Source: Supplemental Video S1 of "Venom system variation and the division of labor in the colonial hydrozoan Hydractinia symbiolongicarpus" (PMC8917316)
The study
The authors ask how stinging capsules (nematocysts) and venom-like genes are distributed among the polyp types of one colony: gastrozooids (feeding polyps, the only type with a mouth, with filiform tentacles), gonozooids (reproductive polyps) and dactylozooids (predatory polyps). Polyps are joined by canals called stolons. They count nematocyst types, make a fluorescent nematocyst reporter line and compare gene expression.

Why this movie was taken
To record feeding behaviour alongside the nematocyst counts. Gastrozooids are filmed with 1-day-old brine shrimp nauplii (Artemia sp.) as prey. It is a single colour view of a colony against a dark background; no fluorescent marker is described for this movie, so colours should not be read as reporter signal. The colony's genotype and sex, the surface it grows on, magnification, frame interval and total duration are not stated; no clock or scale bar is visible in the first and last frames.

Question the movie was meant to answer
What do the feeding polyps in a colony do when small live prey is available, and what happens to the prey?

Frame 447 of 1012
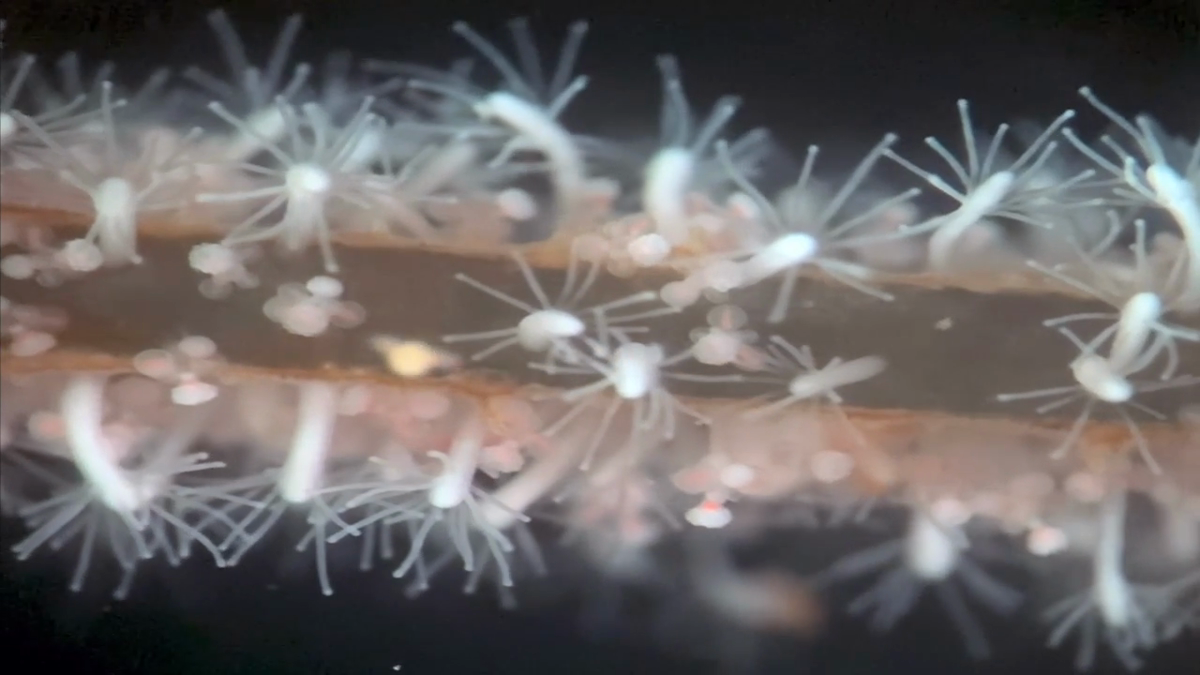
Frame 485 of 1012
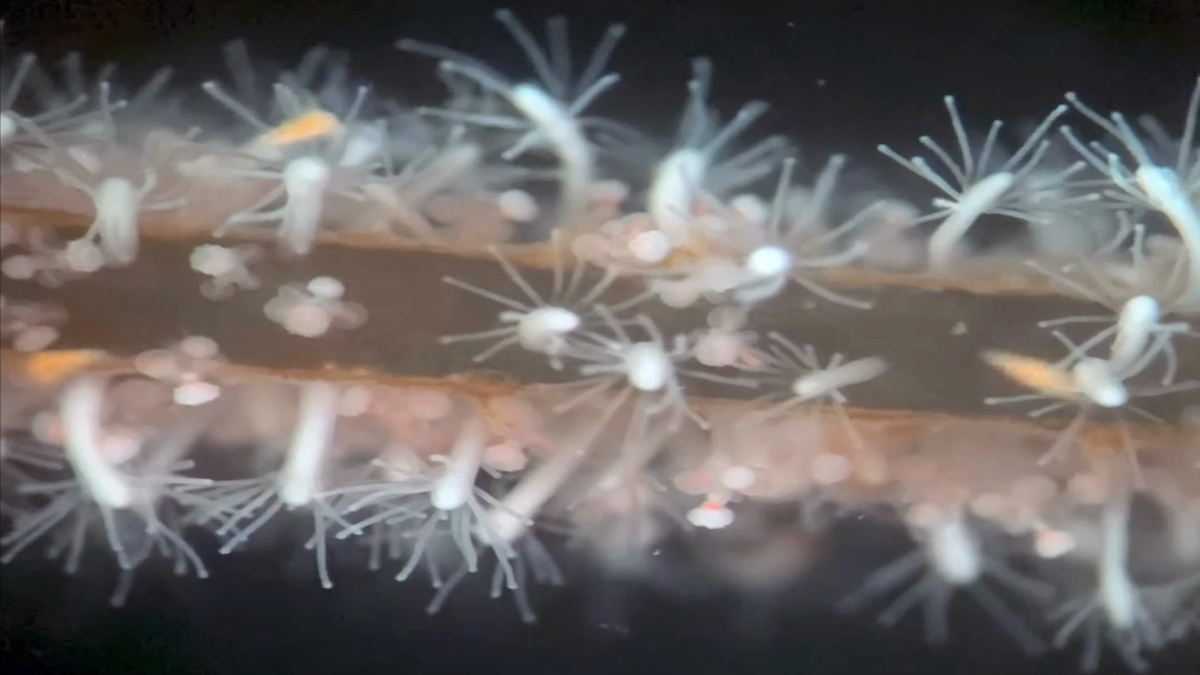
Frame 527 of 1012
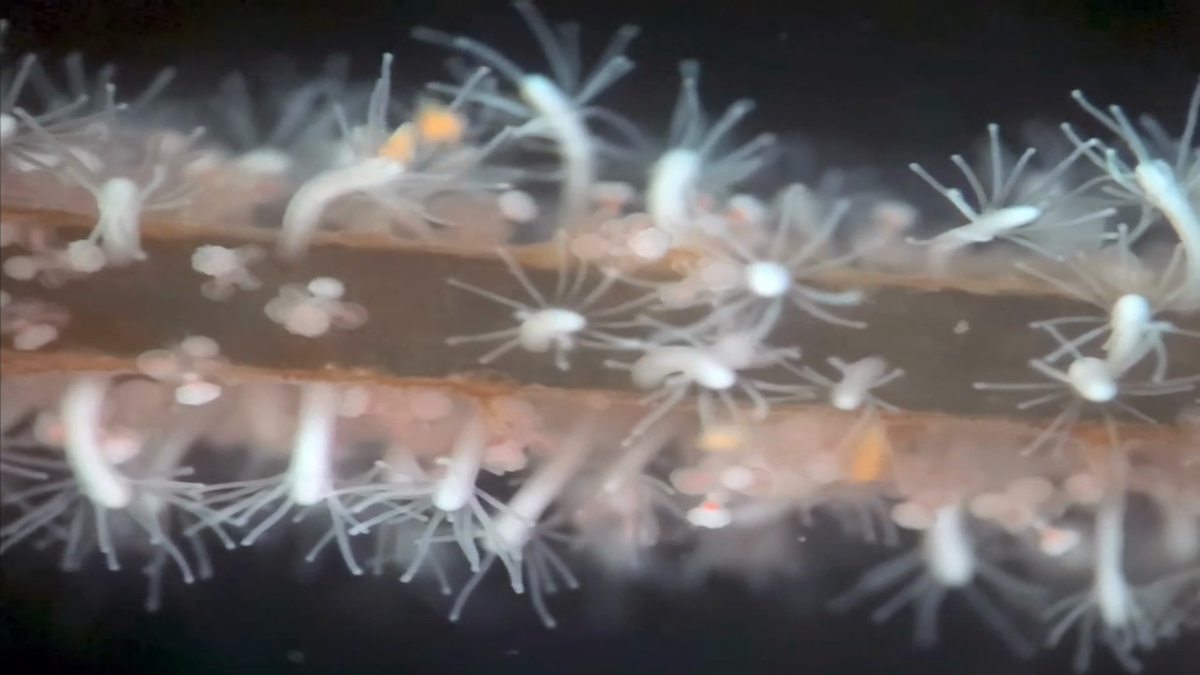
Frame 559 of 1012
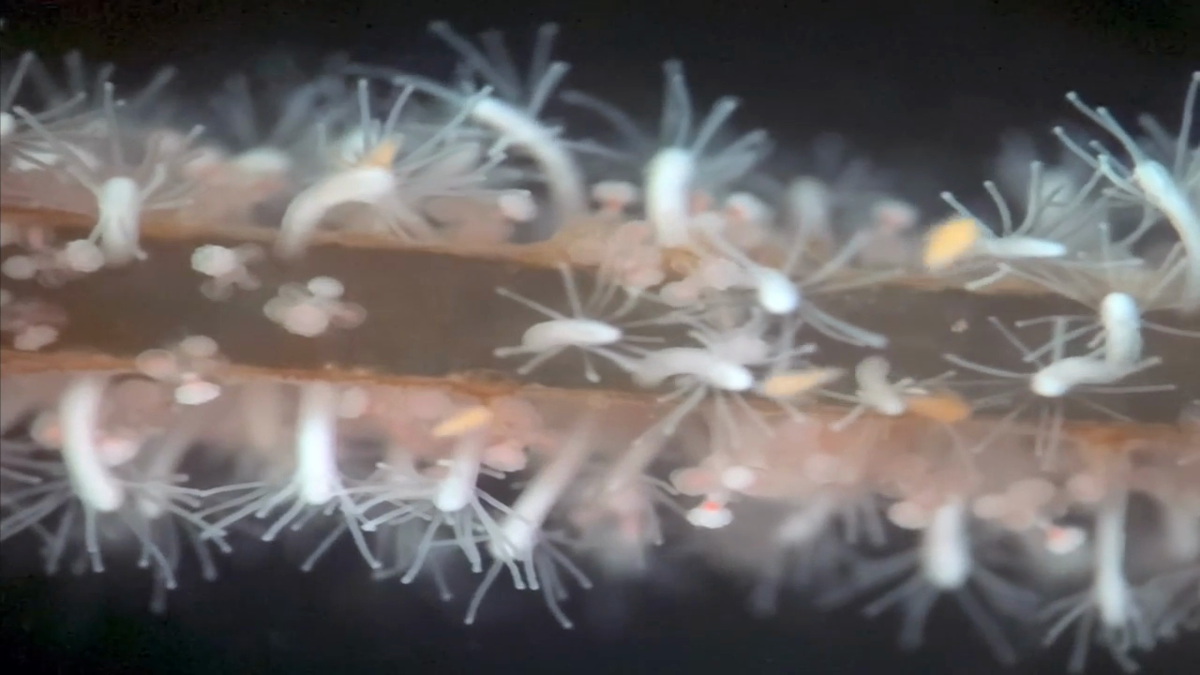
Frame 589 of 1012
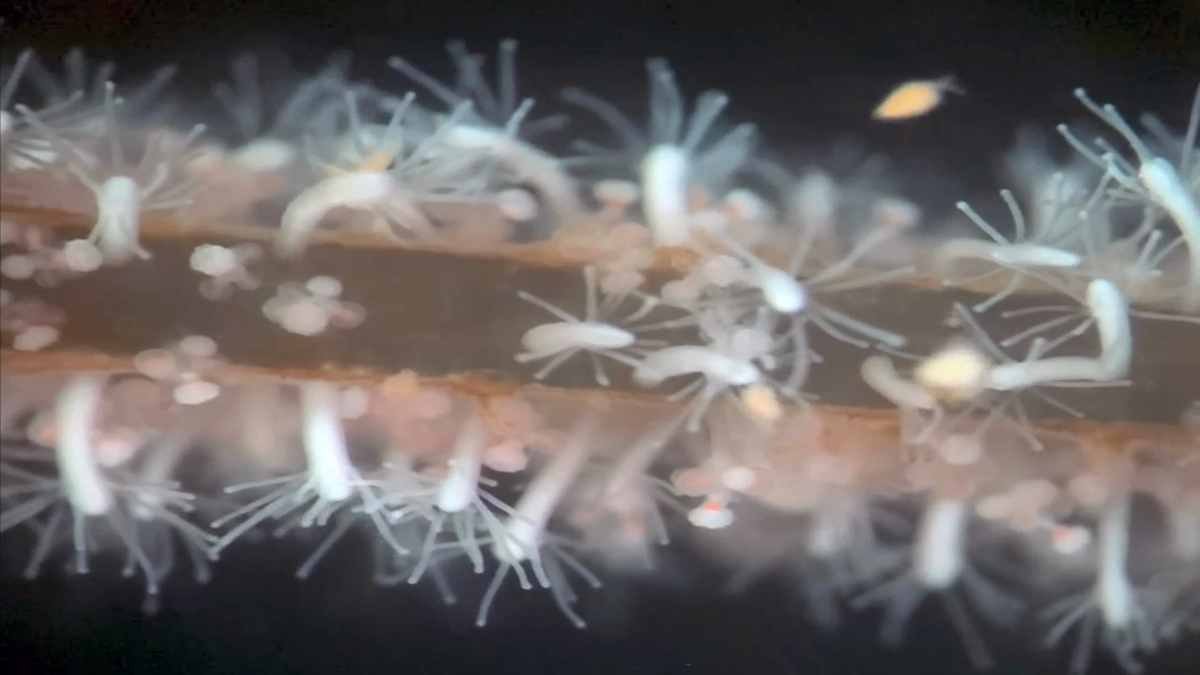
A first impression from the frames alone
Neighbouring mouths gradually converge on one patch where prey accumulates. The notes treat the bends as individual and without shared direction. Across the whole movie, several polyps around the small captor end up oriented toward the same patch. The central captor swings round (489–513) and curves down. The polyp above it turns from pointing outward, to facing the viewer, to pointing into the patch (465–773), then lengthens until its mouth meets prey at about 930. A far-end substrate polyp stretches in from the other side (543–607) and stays. Slow sweeps of this kind would fit a persistent chemical gradient from wounded prey, or stolonal signalling. The earliest turns came before any visible catch, which argues against prey cues as the only cause.

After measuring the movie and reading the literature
Feeding polyps lean toward caught prey, partly temporarily
In one film of one colony, 4 of 6 feeding polyps around a catch pointed at it midway and only 3 of 6 still did at the end; the authors' caption already says that neighbours may bend toward prey, and what triggers the turning could not be settled.

The tests that would show the cause (prey extract away from tentacles, cut stolons, a long prey-free control, another colony) cannot be run on this single movie. Two tests that could be run went against strong claims, including one of mine.

The first was convergence. I digitised mouth direction for six feeding polyps around the small captor. Four of six pointed at the patch at frame 607, but three of six at frame 1011; the other three ended facing away. Mean alignment rose from -0.08 to 0.68 and fell to 0.18. The rise beat 93% of other points on the strip, the whole-movie change only 56% (robust to noise). So the gradual, lasting convergence described by the first reader is a partial and largely temporary one. By about 941 prey lay at three separate points near three polyps, so the 'patch' is three neighbouring catches. The statement that turns came before any visible catch fails, because a nauplius was taken just below the patch at about 317-349 and the first turns began at about 345.

The second was touch. Single cases look touch-driven: one far-end polyp sped up about fourfold after nauplii crossed its tentacles, and an upper polyp was brushed by a nauplius before it folded onto a neighbour's catch. Across 12 polyps, however, prey was detected near the mouth in 20 of 41 large turns and 33 of 88 small movements (p = 0.31). One polyp turned 69 px with no prey seen near it until later. Touch is therefore not shown to be the general trigger, though the detector misses pale prey.

What remains is that movement became more common once prey arrived: 0 of 12 polyps moved 30 px in the prey-free interval and 5 of 12 in the next. That is one interval each, so time and prey are confounded. Neighbours also leaned toward another polyp's prey at three further sites, chosen because bending was seen there; an adjacent polyp at one of them stayed still.

The source already says this in words: surrounding gastrozooids 'may also react to a neighboring polyp by bending inwards towards the prey item'. The text, Figs 1 and 2, the graphical abstract and the other supplement, a title still of the movie, add no measurement. Related reviews that I opened mention bending, colony responses and colony nerves, not convergence on prey. The finding is real in part, temporary in part, of unknown cause, and already reported in kind.

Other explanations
1. Touch of prey on each polyp's own tentacles as the main trigger of the large turns: about 35%. For: R1, T2, U's second bend. Against: 20 of 41 versus 33 of 88, p = 0.31. The detector misses pale or blurred prey and prey held at tentacle tips beyond 110 px, so this is weak evidence either way.
2. A chemical cue from wounded prey: about 25% as a contributor. For: L2 (cosine 0.84 to 1.00, 773-825) and T1 (0.60 to 0.98, 543-607) lean toward prey already held by another polyp; 5 of 12 polyps turned in the first interval with prey, all five with no prey detected within 110 px. Against: tentacle crowns overlap in both leaning cases; A, R2 and V turned away while prey was still held. No extract test possible here.
3. A signal through stolons or nerve net: about 7%. For: nerves reported in Hydractinia colony tissue. Against: onsets spread from about 345 to 941. Cannot be tested without cutting stolons.
4. Spontaneous swaying that happens to line up: about 25%. For: the final gain is at chance; V and U turned without detected prey. Against: 0 of 12 large movements in the prey-free interval, though that is only 100 frames.
5. Artefact: under 3% (control polyp L6 stays in place, a check table).
These overlap and do not sum to one.

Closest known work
PMC8917316 (source; passages, full supplement text and figures opened): nearest. Same movie, same neighbour bending in words. Left as new here: only the measured rise and fall (4 of 6, then 3 of 6) and the failure of the simple touch test.
PMC12464821 (opened at passages): lists polyp bending and prey capture, and says Hydractinia colonies show coordinated responses to external stimuli (citing Josephson 1961); nothing on convergence on prey.
PMC10512838 (opened at passages): nerves in hydroid colony tissue; several studies saw no rapid colonial response to local stimuli; nothing on convergence on prey.
PMC7098123 (opened at passages): Hydractinia overview; nothing on this in the passages seen.
The searches found no paper measuring neighbour recruitment to prey in hydroids; older physiology papers are cited in a check but were not opened.

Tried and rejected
- Lasting convergence on one patch: rejected, 3 of 6 at the end and gain at the 56th percentile.
- Turning before any catch: rejected.
- My own first reading, that most turns follow prey touch: not supported when tested, 20 of 41 against 33 of 88, p = 0.31. Withdrawn as the main account.
- Automatic tracking of U after about 760 and of R1 during nauplius crossings failed, so hand-digitised tips were used.
- Prey detection finds nauplii seen by eye at 489, 555 and 941 but misses some pale or blurred ones.
- Not possible here: prey extract, cut stolons, long prey-free control, second colony. Digitising was by one person, not blind, in projection, with polyps facing the viewer giving unreliable angles; 12 polyps, one movie.

